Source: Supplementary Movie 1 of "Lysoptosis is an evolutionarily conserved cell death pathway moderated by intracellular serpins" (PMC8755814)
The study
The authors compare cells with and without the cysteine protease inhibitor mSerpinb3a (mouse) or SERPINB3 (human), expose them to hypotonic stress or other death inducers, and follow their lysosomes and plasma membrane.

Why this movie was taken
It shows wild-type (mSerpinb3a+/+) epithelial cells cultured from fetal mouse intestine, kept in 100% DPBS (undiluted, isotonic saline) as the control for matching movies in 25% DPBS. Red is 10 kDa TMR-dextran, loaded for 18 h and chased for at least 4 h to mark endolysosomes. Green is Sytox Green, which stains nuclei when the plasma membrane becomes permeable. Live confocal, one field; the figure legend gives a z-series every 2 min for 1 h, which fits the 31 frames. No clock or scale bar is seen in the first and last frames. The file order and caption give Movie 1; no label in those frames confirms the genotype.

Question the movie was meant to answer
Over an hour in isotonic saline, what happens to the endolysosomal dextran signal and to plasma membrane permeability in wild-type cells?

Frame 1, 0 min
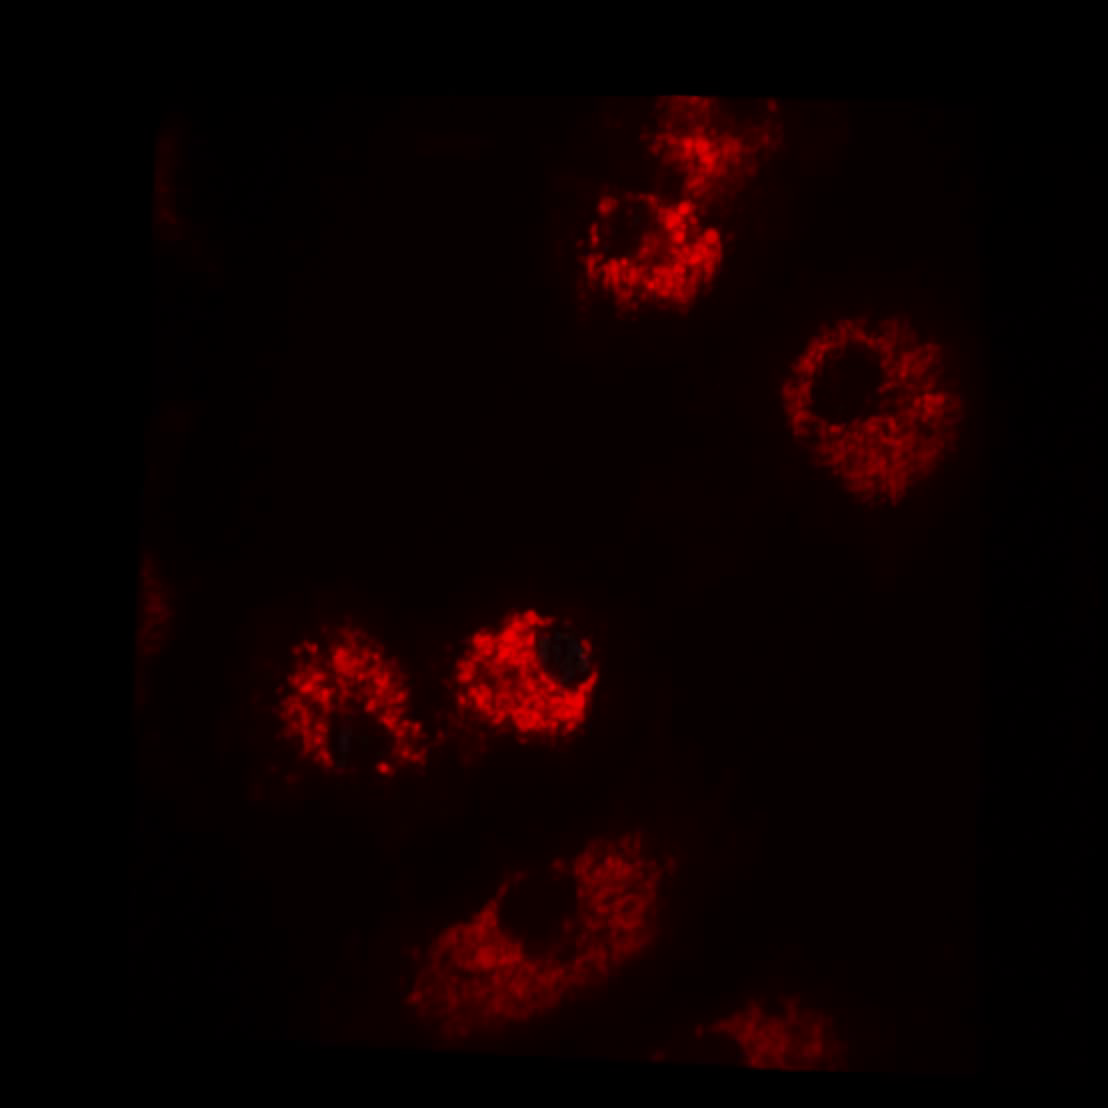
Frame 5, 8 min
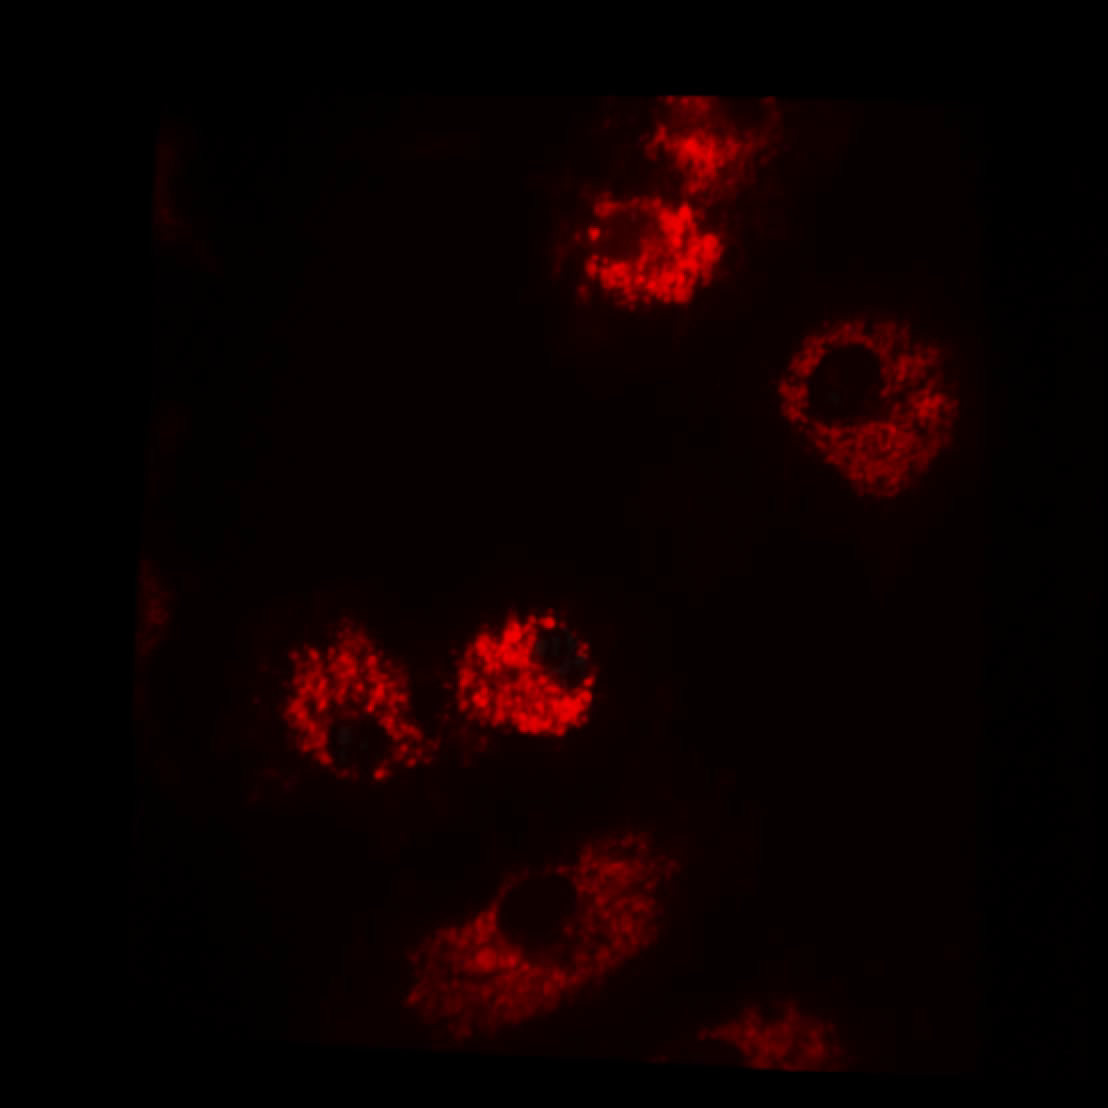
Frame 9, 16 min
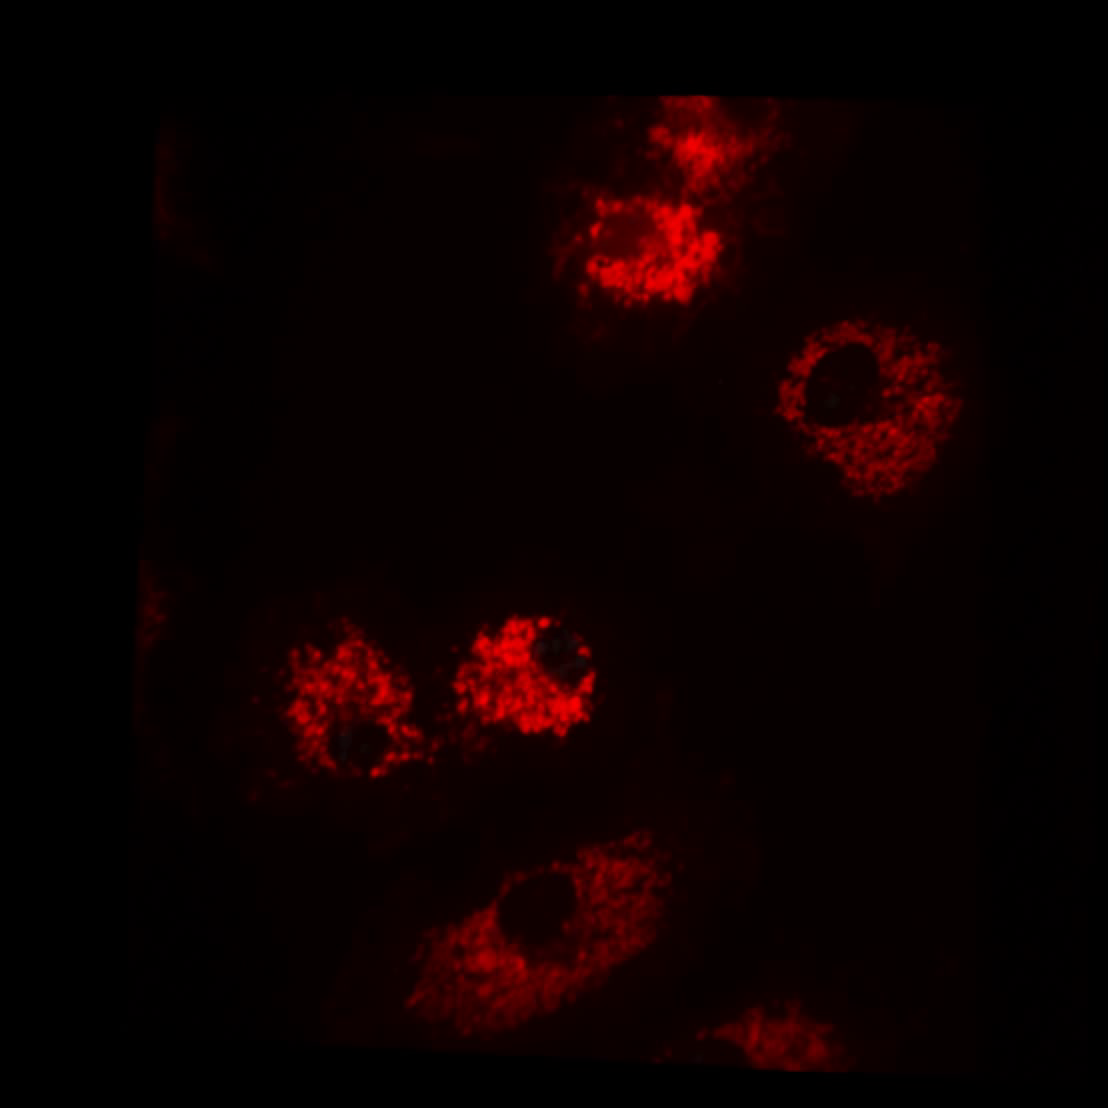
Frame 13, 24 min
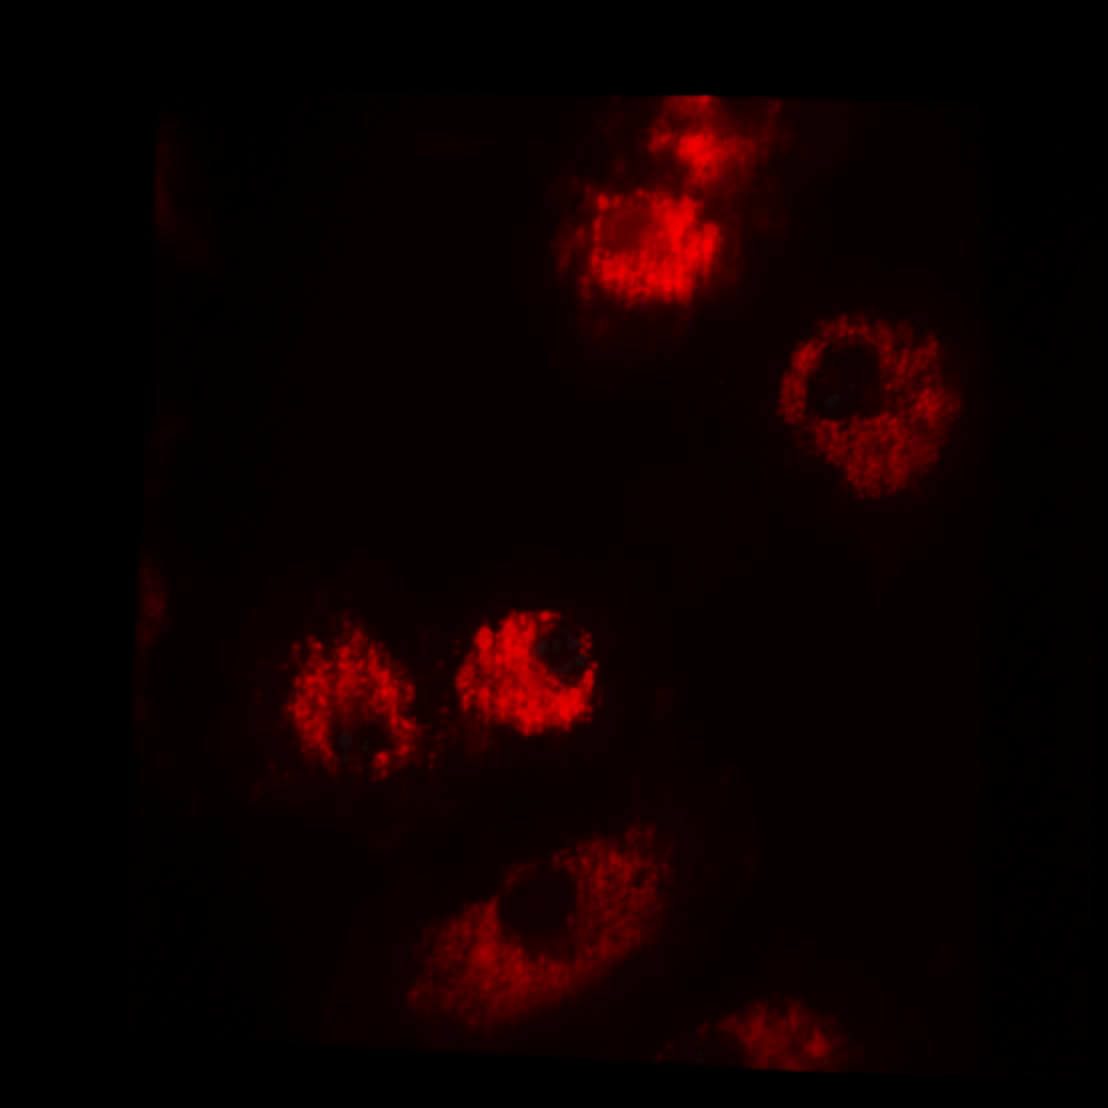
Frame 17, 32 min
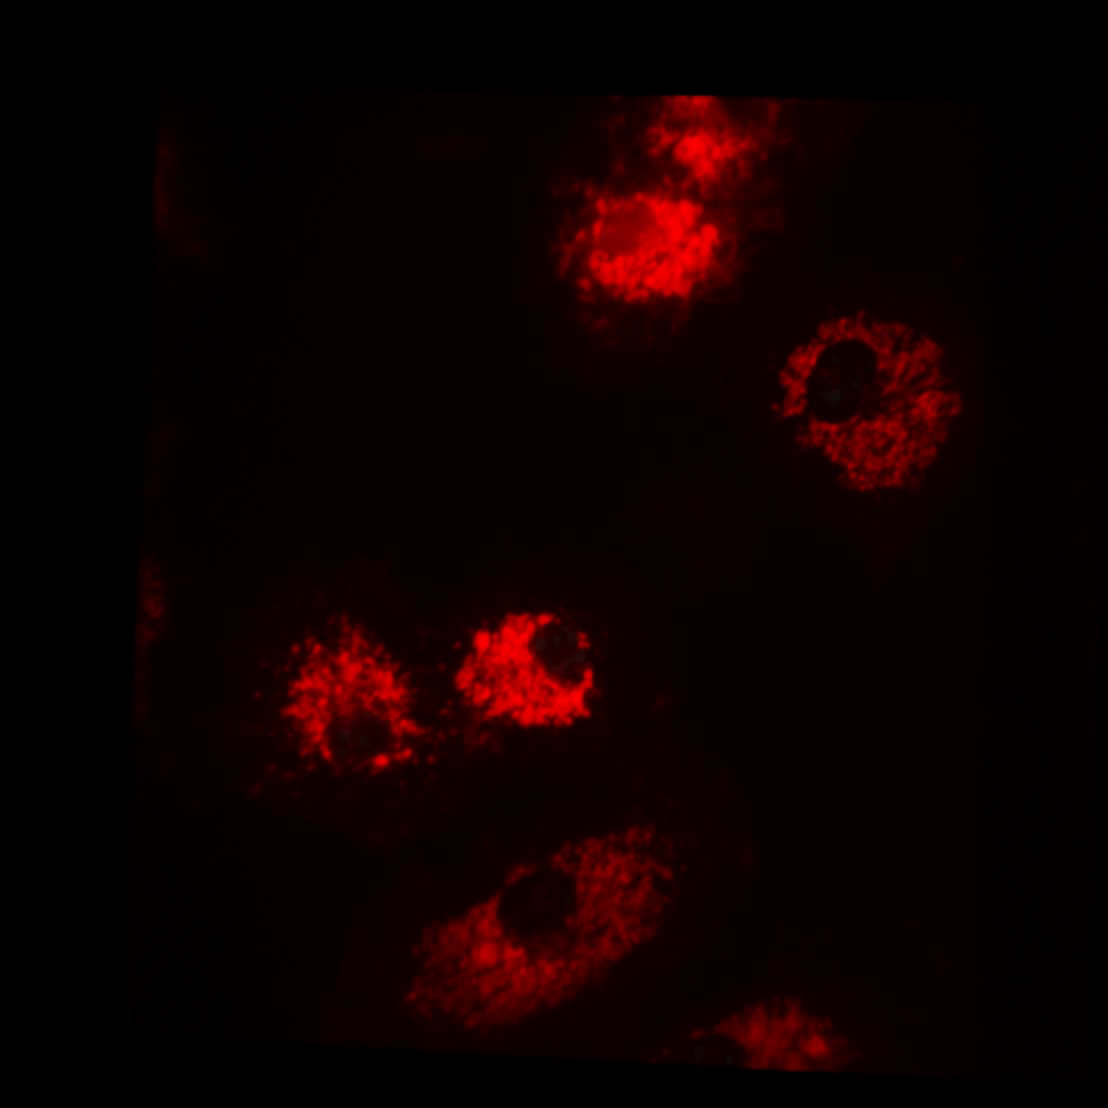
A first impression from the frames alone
Nuclei of three wild-type cells fill with dextran signal one after another in isotonic saline, without Sytox Green staining. Seen: the upper nucleus gains haze from the first minutes. The two central nuclei follow, the bright one faintly by 16 min and the left one from about 20 min. All three become even areas that end at the nuclear edge, while the right-hand nucleus stays dark and most dextran stays in granules. Known: 10 kDa dextran can pass nuclear pores but should not leave intact lysosomes. Inference: slow, partial endolysosomal leakage occurs in the nominally unstressed control, with the plasma membrane still excluding Sytox Green. The background predicts no stress here, so the lysosomal baseline of the assay is not zero. Small dye-bearing fragments escaping through narrow lesions, rather than whole dextran, would look similar.

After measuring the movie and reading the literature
Lysosome dye fills nuclei in unstressed control cells
In two films of supposedly unstressed control cells, a red tracer meant to stay in lysosomes slowly appeared in most of the cell nuclei that could be measured (9 of 12 clearly), while the green dead-cell dye never appeared; why it spread was not tested.

The tests that would settle the cause, z-slices, bleaching, a size series, a galectin reporter and an unilluminated control, cannot be run on these files. What follows is what the pixels show.

In the isotonic wild-type control, three of five scorable nuclei clearly fill with red signal during the hour: upper from 26 to about 150, left 17 to 81, bright about 20 to 87. The right-hand nucleus goes only from 17 to 21, and the elongated one rises slightly, 17 to 28, so it is not a clean negative. The upper cell leads; the two central cells follow nearly together at about 32 min, so the sequence is less orderly than first described.

This is unlikely to be a display or focus effect. Background rises by one grey level, almost nothing is saturated, and a plainly blurred frame leaves four of five nuclei within a few levels of their neighbours. The left nuclear signal is even with a crisp edge, and thin cytoplasm around it brightens too. No green nucleus appears, but these fields hold no dead cell to prove the stain worked.

In the null-cell isotonic movie, all seven measured nuclei with their own granules rise, six clearly. That makes 9 of 12 across two fields. In hypotonic wild-type cells, three of five scored areas rise only after about 40 min and two stay flat; settings may differ, so this is suggestive only.

The best reading is slow, partial escape of TMR-labelled material from vesicles. Total red grows in leaking cells (upper cell 1.7 to 3.0 million), as expected if crowded rhodamine brightens on dilution; this is inference. Whole dextran and smaller dye pieces cannot be told apart. One isolated nucleus without visible granules also brightens, which leakage from its own vesicles does not explain. The cause is untested. The relation to dextran load weakens after correction for brightness, and published work finds TMR alone a poor photosensitiser, so imaging light is only a candidate.

The paper says these controls showed no Sytox uptake or loss of dextran. Fig. 1g prints the filled nuclei at 60 min without comment or a time-zero panel, and the Methods count thresholded objects, which would not record a diffuse pool. Sub-lethal lysosomal leakage is already a known idea. What remains is a caution about this assay's baseline in two control fields, not a new phenomenon.

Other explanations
1. Haze, projection overlap or focus drift: about 0.1. For: rendered projection; whole-cell brightness rises; the bright nucleus is 61 vs 54 in the blurred frame. Against: the other four nuclei do not jump in that frame; the nuclear ratio about triples in three cells but not in the right-hand cell of the same stack; crisp edge. No z-slices, so not excluded.
2. Display scaling or gain drift: about 0.02. Against: background 8.3 to 9.4, right-hand nucleus 17 to 21, against about four-fold elsewhere.
3. Dye fragments or free TMR rather than dextran: about 0.5 within the release explanation. For: long load and chase; granule-poor nuclei gain signal; thread-like label. Against: nothing decisive; no size series in these cells.
4. Imaging light as the cause: about 0.4, untested. For: progressive under repeated stacks; absolute rise goes with initial dextran (Spearman 0.80, p=0.10, n=5 in Movie 1; 0.77, p=0.016, n=9 in Movie 2 including the two granule-poor nuclei). Against: this is confounded by brightness; worked by hand from the a check ratios, the gain in ratio gives only about 0.6 (n=5) and 0.5 (n=7, granule-bearing), not significant; TMR alone is not photolytic and endocytosed TMR-K9 stays punctate in PMC3056768; heavily loaded wild-type cells in Movie 3 keep flat nuclei for about 40 min, though settings may differ.
5. Plasma membrane failure or Sytox bleed-through: about 0.05. Against: green 10-15 at most, versus 250 in dead nuclei of Movie 3. Not zero, because the control fields have no positive cell.

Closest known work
Nearest: PMC8972055 (opened, passages), a review of low-level lysosomal leakage ('minority LMP') with cathepsins in cytosol and nucleus of living cells. Same: partial leakage reaching the nucleus without death. Differs: proteases rather than dextran, no imaging controls, not FIECs. Left as new: only that a tracer fills nuclei in the isotonic control fields of this assay, in both genotypes.
PMC3056768 (opened, passages): light drives TMR-TAT from endosomes to cytosol with rapid death; TMR alone is not photolytic. Same: TMR cargo leaving endosomes during imaging. Differs: needs an arginine-rich peptide, acts in seconds, Sytox-positive.
PMC7224388 (opened for one keyword, abstract seen in search): about half of cells recover from LLOMe lysosomal damage. Differs: an applied agent.
PMC8755814 (source, opened): dextran loss under hypotonic stress.
Search only, not opened: PMC8863609 (ATP-induced lysosomal leakage), PMC7156650 (galectin-9, endosomal escape). Ten title-and-abstract searches found no report of this in isotonic controls; full texts were not searched.

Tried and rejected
First disc on the bright nucleus caught an overlying spot (CV 0.7) and suggested an early rise; replaced by a cleaner disc and a median. Blur, gain drift and saturation tested and not supported as the source. Dose relation to dextran load: positive for absolute rise, weak and not significant once divided by perinuclear brightness, so not used as evidence for photodamage. Free dye in mitochondria: thread-like label in the right-hand cell, not decidable at this resolution. Search for the S17 control image reached the S16 legend instead.

